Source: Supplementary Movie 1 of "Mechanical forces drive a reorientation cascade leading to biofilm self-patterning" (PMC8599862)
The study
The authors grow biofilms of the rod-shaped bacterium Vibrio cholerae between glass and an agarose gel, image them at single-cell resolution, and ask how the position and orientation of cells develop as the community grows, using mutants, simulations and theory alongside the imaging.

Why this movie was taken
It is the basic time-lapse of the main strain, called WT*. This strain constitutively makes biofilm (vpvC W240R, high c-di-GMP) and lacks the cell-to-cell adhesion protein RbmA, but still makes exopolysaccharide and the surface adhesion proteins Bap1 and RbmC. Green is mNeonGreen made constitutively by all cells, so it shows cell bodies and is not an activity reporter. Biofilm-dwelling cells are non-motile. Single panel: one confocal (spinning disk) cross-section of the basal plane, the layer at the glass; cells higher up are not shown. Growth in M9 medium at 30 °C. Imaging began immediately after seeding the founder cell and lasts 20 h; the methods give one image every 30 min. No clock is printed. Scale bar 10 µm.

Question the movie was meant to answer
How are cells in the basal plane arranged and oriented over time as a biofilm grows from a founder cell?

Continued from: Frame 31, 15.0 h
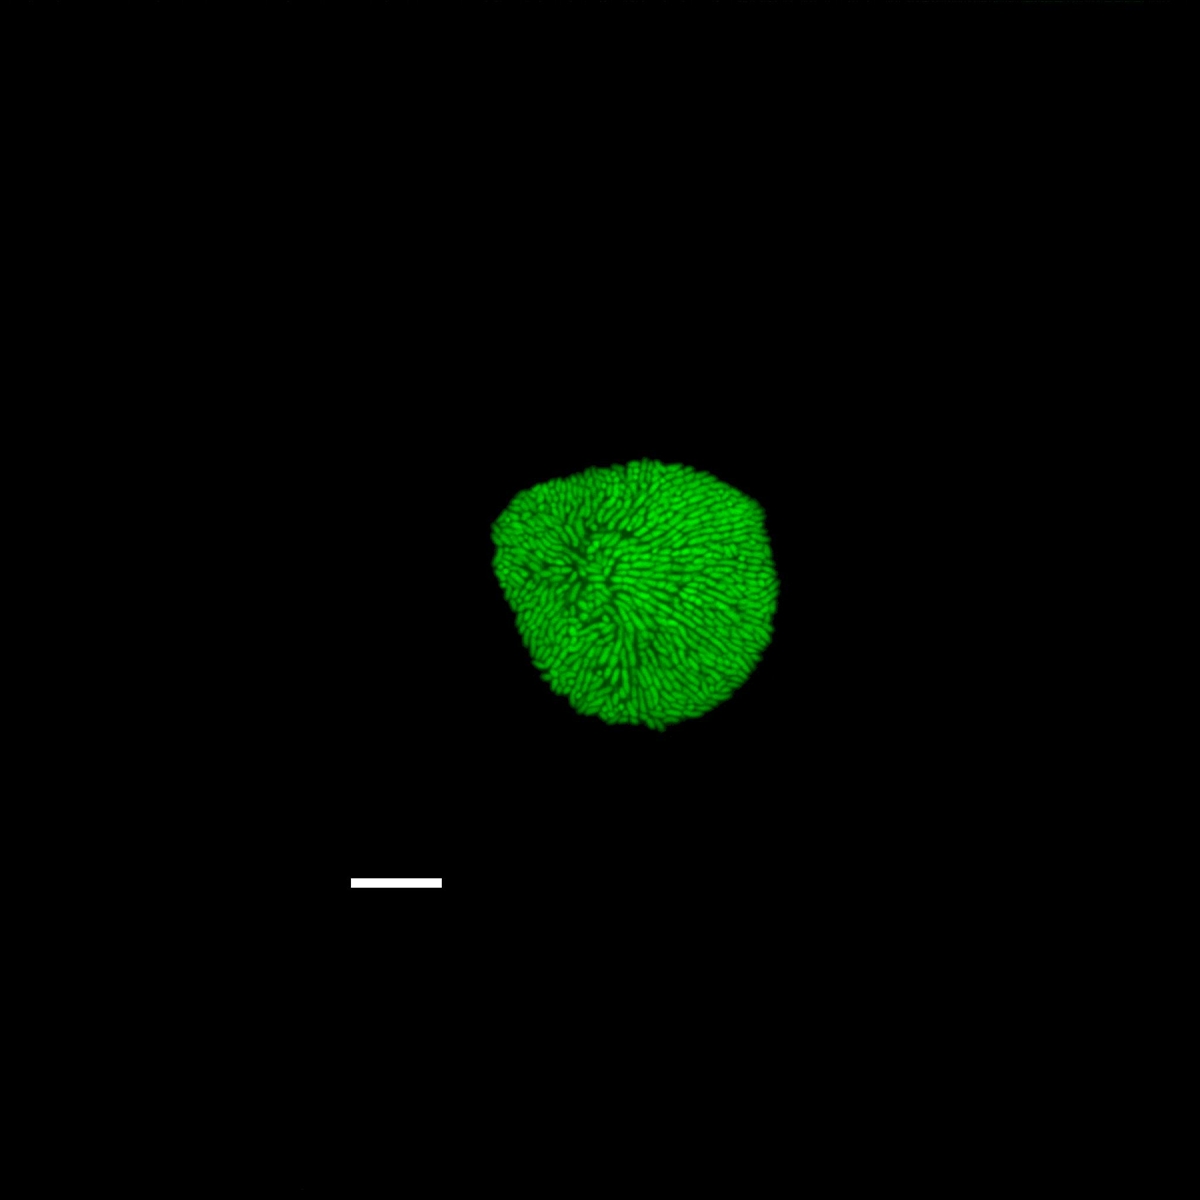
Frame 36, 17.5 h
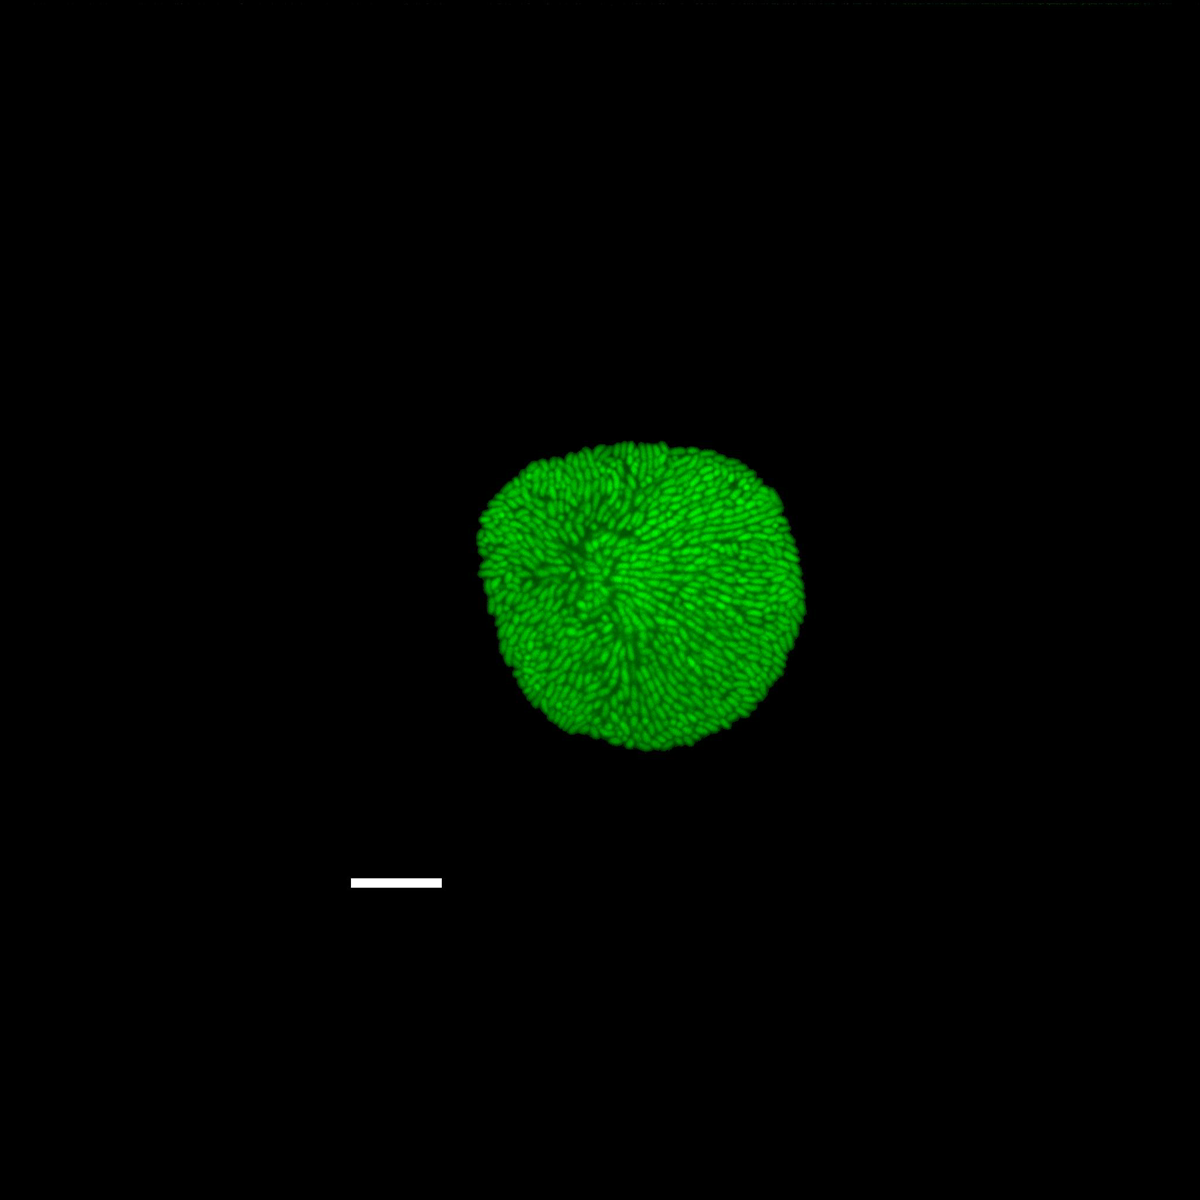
The biofilm is still spreading by growth in an outer band of cells, while the interior stays nearly fixed in place. The basal sheet widens from about 32 to 36 µm and gains roughly 34% in area over 2.5 h. The images at 16 and 16.5 h are almost identical and were probably taken close together; otherwise the rim advances at a nearly steady 1.1–1.3 µm per hour. The earlier abrupt slowing has therefore not continued. The core stays put, and so do small misaligned patches well outside it, one only about 4–5 µm behind the rim at 15 h, as the edge ahead advances nearly 3 µm.

A growing band of constant width would give such a steady speed. Adhesion through Bap1 and RbmC may resist interior sliding, or inner cells may be growing slowly or upward out of this plane. In *E. coli* colonies, steady radial spread has been attributed to interior cells turning upright under mechanical constraint rather than to radial nutrient gradients (PMC12106844), so depletion is not required.

The spacing between division notches along files dips by about a tenth at 16 h and then partly or fully recovers, so cells show no clear lasting shortening. Radial order survives, and the once-straight flank bulges outward, rounding the colony, though some rim rods remain oblique.

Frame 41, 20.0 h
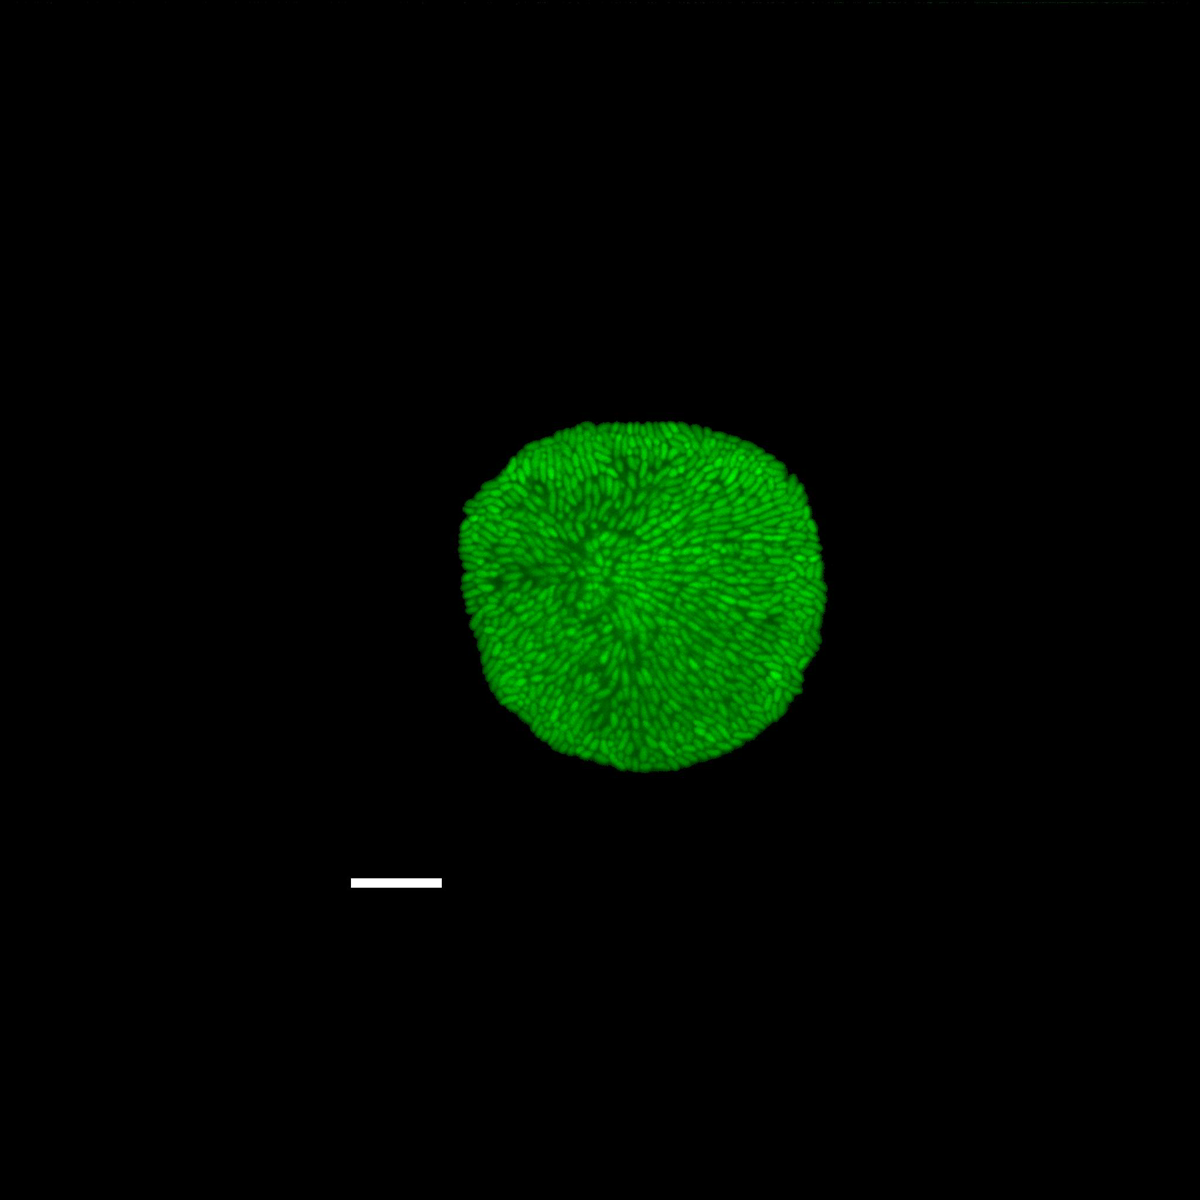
The biofilm keeps spreading through a growing outer band, while the interior is now fixed almost cell by cell. One bright rod about 11 µm from the core keeps its position and angle for the whole 2.5 h without visibly dividing. Nearby rods do the same, and cells more than 5 µm behind the rim drift by only about 0.1 µm per hour or less. Inner cells near that rod have therefore probably nearly stopped growing, perhaps from nutrient limitation, rather than simply being held down by Bap1/RbmC.

The sheet widens from about 36 to 41 µm and gains roughly 29% in area. The rim starts at about 1.1 µm per hour but slows to about 0.9 after 18.5 h. The growing band may be narrowing or its cells growing more slowly; depletion, drag and growth into other layers all remain possible.

The radial pattern is preserved in the interior, along with its misaligned patches. Rods in the outermost micron show no radial preference, with many lying oblique or along the rim, whereas those 2–3 µm behind are clearly radial. New edge cells have probably undergone too little radial stretching to turn. Inner cells also look slightly dimmer, possibly from bleaching without renewal or tilting out of plane.

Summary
A *V. cholerae* founder becomes a radially patterned sheet because non-motile rods push on neighbours as they grow, while surface adhesion and gel probably resist that push unevenly. The founder lay flat at 0 h. Its progeny first packed into a compact spindle (3 h), with blurred signal suggesting tilted or stacked cells. One rod escaped along the glass from an end by 3.5 h, others followed, and more broke out along one flank by 6.5 h and the opposite flank by 8 h, merging by 9 h into a patchwork about 11 µm across. From 11.5 h almost all movement lay within about 3 µm of the rim, and by 13.5 h rods radiated across most of the colony. Radial stretching in that moving band probably turned them, though neither force nor tilt was measured. Rim speed fell from about 2.6 µm per hour near 14 h to 1.1 by 15 h, then to about 0.9 after 18.5 h. The sheet reached about 41 µm at 20 h, its interior nearly fixed and its pattern preserved.

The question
Basal cells pass from a single flat rod, through locally aligned patches without shared direction (6.5–9 h), to a colony-wide aster: rods point outward around a small, disordered, off-centre core of short profiles (13.5–15 h). That order persists to 20 h. The outermost micron stays disordered throughout, while rods 2–3 µm behind it become radial. The movie answers the in-plane arrangement clearly, best shown by comparing 9, 13.5 and 20 h. It answers three-dimensional orientation only partly, because short profiles could be upright or simply short cells. It does not establish the cause: one colony, without layers above, force measurements or adhesion mutants, cannot separate stretching, adhesion and gel confinement.

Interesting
Interior cells stop moving long before the end, and some apparently stop dividing (17.5–20 h), while the rim advances. This could mean nutrient-limited growth, or adhesion diverting growth upward. A second biofilm of this strain, in Supplementary Movie 3, kept accelerating well beyond the size at which this one slowed, so the slowdown is not a fixed consequence of size. I am fairly sure of the arrest, unsure of its cause. Track division in 3D, refresh the medium, and compare mutants lacking Bap1 and RbmC.

The moving band is narrow for the expansion it supports: at 13.5 h it would need to double in about an hour, faster than the roughly 1.4 h basal doubling of 6.5–9 h. Rim cells may grow faster, or cells may enter the plane from above. This is tentative. Image the rim in 3D every few minutes and follow lineages.

The aster stays off-centre and once had a second, joined focus, apparently inherited from the early breakouts. Chance anchoring of the first few cells may set the later pattern. This is tentative from one colony. Trace lineages in many colonies, or ablate early core cells with a laser and see whether the aster moves.

